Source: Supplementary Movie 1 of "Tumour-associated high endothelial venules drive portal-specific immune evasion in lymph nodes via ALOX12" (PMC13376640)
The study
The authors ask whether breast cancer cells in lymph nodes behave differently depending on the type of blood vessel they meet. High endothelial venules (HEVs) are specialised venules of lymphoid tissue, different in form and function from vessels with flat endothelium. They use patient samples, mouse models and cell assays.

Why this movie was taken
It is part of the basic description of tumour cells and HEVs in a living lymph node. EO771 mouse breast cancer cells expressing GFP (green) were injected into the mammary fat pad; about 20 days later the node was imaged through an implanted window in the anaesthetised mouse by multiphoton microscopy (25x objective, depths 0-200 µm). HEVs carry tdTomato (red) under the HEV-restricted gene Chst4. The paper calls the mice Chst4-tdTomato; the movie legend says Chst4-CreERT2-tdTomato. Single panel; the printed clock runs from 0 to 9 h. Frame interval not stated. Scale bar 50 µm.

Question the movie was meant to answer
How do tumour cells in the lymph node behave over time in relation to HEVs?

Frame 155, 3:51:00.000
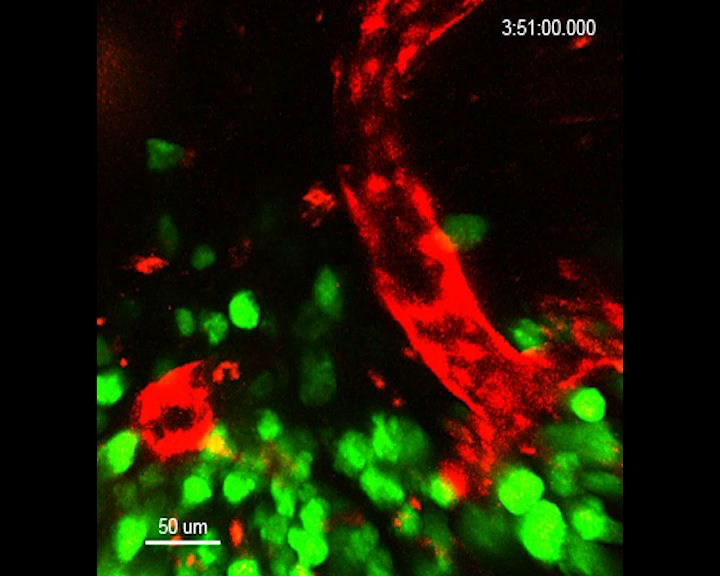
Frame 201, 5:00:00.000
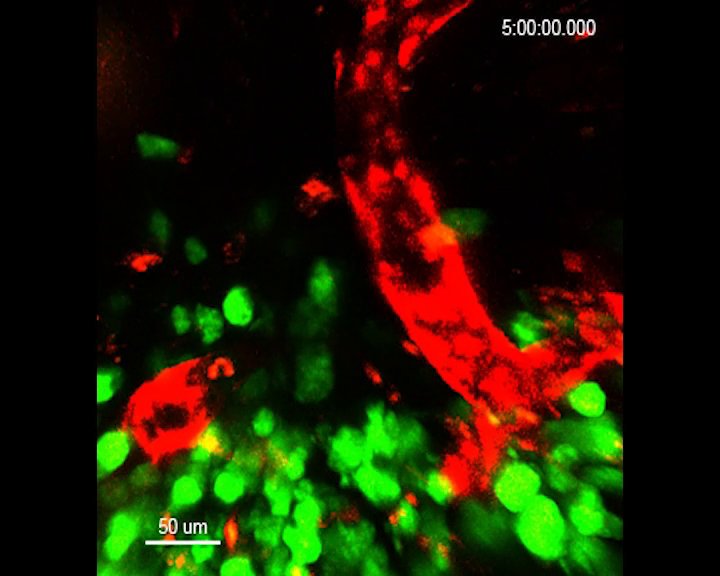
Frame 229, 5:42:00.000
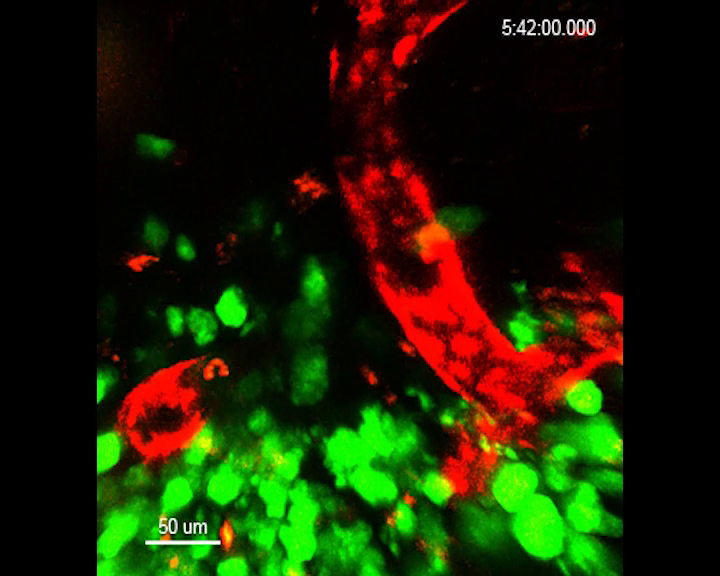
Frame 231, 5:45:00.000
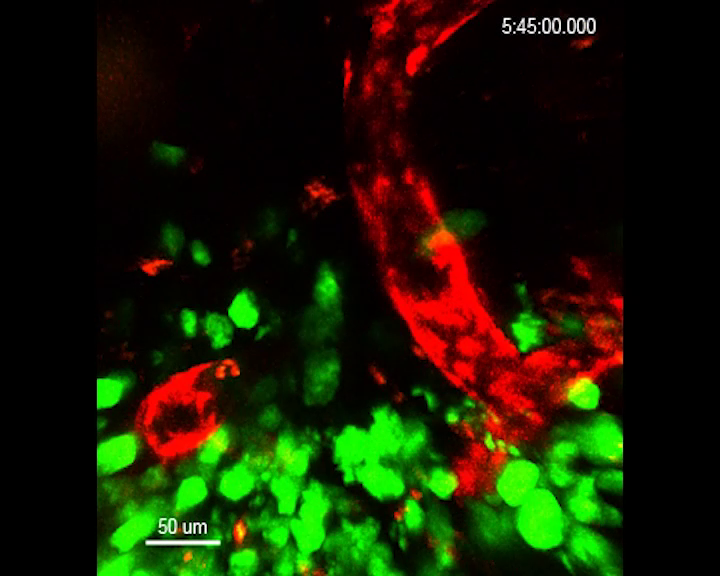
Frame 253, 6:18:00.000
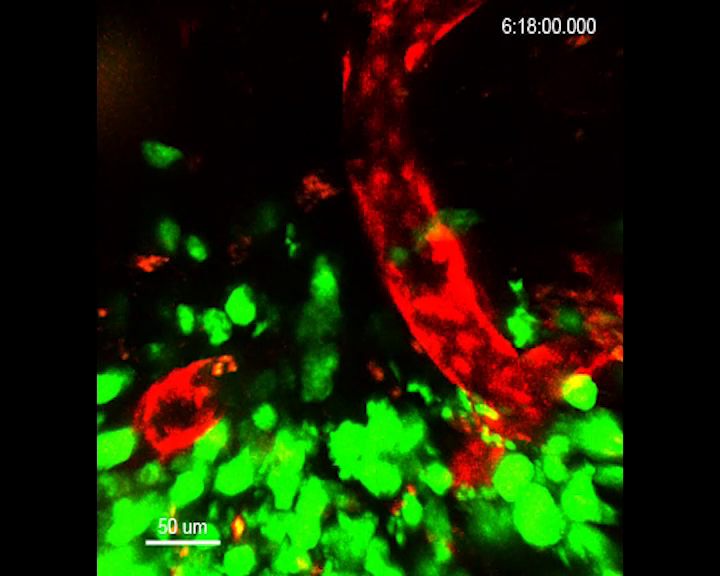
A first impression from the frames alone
A solitary tumour cell passes from outside to inside the long HEV outline over about four hours. Frames: the cell rests outside the wall for hours. After 3:51 it elongates, spreads an inner lobe over the endothelium, straddles the wall by 7:24, trails a tail, and lies rounded inside the outline by about 8:09, where it stays to 9:00. Vessel width barely changes. Known: HEVs normally carry lymphocytes from blood into tissue, so this runs opposite to the main physiological direction. Inference: slow intravasation through an HEV. Sliding over the roof or under the floor of the vessel is the main rival, because depth and lumen are not marked.

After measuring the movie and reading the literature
Tumour cell enters venule outline; already reported
In this movie one breast cancer cell lengthens and moves across the edge of a lymph-node venule until it lies wholly within the vessel's outline, an event the authors themselves marked with an arrowhead, but the flat view cannot show whether it entered the blood space or slid above or below the vessel.

The test that would settle the meaning of this event, the depth of this cell relative to the vessel wall, cannot be run on the movie. What can be said is that one of three tumour cells tracked on the tumour-poor side of the long HEV begins just outside the vessel's edge and ends wholly within its outline. Its centroid goes from 16 um outside to 22 um inside the fitted edge over nine hours, and all of its area is inside from about 8:03. It lengthens from 30 to 53 um by 5:42 and rounds again.

Two parts of the first account need correcting. Overlap grows from about 1 h, so the cell does not rest and then set off at 3:51; that abrupt look comes from a display step with a sideways jump. And up to 3:39 two neighbouring tumour cells drift the same way by 14 and 19 um, against 17 um for this one, so the early approach is largely shared. After 5:45 it moves about 20 um more than they do, which is its own.

Does it enter the blood? I first took a dip in wall red at the crossing as a sign of passage. With earlier frames and other wall rows as controls, similar dips are found without crossing, and the channel is saturated; that evidence is withdrawn. Red under the cell is higher than around it in mid-course, as overlap would give, and lower only at the end. A green body of 11-13 um appears ahead of the leading lobe at about 5:51, briefly linked to it by green, and crosses to the far edge of the vessel. In flowing blood a loose body should be swept off (established knowledge), so flow is absent, the body is held, or it travels outside the lumen. Its steps follow those of the cell only weakly (r = 0.24), so its origin stays open. I put entry into wall, sheath or lumen at about 45% and sliding over or under at about 50%.

The paper already reports the event. The text says cells moved towards and intravasated HEVs at about 9 um/h, citing this movie, and Supplementary Fig. 2b puts an arrowhead on this cell at 540 min. Its orthogonal views show another field. Exit through lymph-node HEVs had been proposed earlier, as a reviewer notes. What is left is a caution about one example and one undescribed small body.

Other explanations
1. Sliding over the roof or under the floor, about 50%. For: no depth information; added red and green at overlap in mid-course; no wall gap shown; no wash-out; the small body crosses the whole outline to the far edge. Against: elongation at the wall and lower red under the cell at the end, both weak.
2. Tissue shift or focal change alone, about 5%. For: shared drift to 3:39 and jump near 3:51. Against: about 20 um beyond the neighbours after 5:45, with shape change.
3. Gain change making false overlap: rejected as sole cause, since position changes within constant-gain stretches, but it creates the sudden look of entry at 3:51.
4. The small body as a separate cell or a GFP-carrying phagocyte: open. For: many small green bodies appear elsewhere after about 5 h, and in the wall frame its steps follow the cell's only weakly (r = 0.24, n = 61 steps). Against: early green link, similar net movement (-17.7 against -17.2 um) and near-constant separation of 33-39 um. The r of 0.82 in image coordinates includes shared image jitter and is not evidence.

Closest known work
PMC13376640 (source; opened in passages): same cell, same claim; nothing of the main finding is left as new.
PMC8487881 (opened in passages): nearest other paper opened. Review stating that two 2018 studies concluded LN HEVs could be an exit route for cancer cells, and questioning its relevance; no single-cell time course in the passages.
PMC7649363 (opened in passages): re-dissemination from lymph node metastases through TMEM doorways on blood vessels, openings of about 20 min; here hours, on an HEV.
PMC9715433 (opened in passages): T and B cells cross HEVs through a perivascular channel between endothelium and reticular cells; trans-endothelial step about 3 min for B cells; opposite direction and much faster; shows a sheath that could hold cells inside the red outline's margin.
PMC6002772 (Pereira 2018): not in the open collection; title only, a check.
PMC8331046 (opening only): breast cancer cells move along, penetrate and exit endothelial networks in culture.
Left as possibly new: only the small body, 1 event, untested.

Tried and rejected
Wall-gap test: first read as a local dip at the crossing; with earlier frames and other rows as controls it is not specific, so I dropped it. Step correlation of cell and small body in the wall frame is weak (r = 0.24), so 'in step' is narrowed to similar net movement. Chained whole-vessel registration was unstable at gain steps, so positions are relative to fitted edges. Landmark templates are loose: along-wall ambiguity and likely slips on changing objects. Apparent area of the cell fell from 532 to 401 um2 with changing gain and thresholds, so it may also be leaving focus. 'Rests outside for hours, then enters after 3:51' is rejected. Searches on fragments or blebs gave no match in titles and openings. First script failed on import.

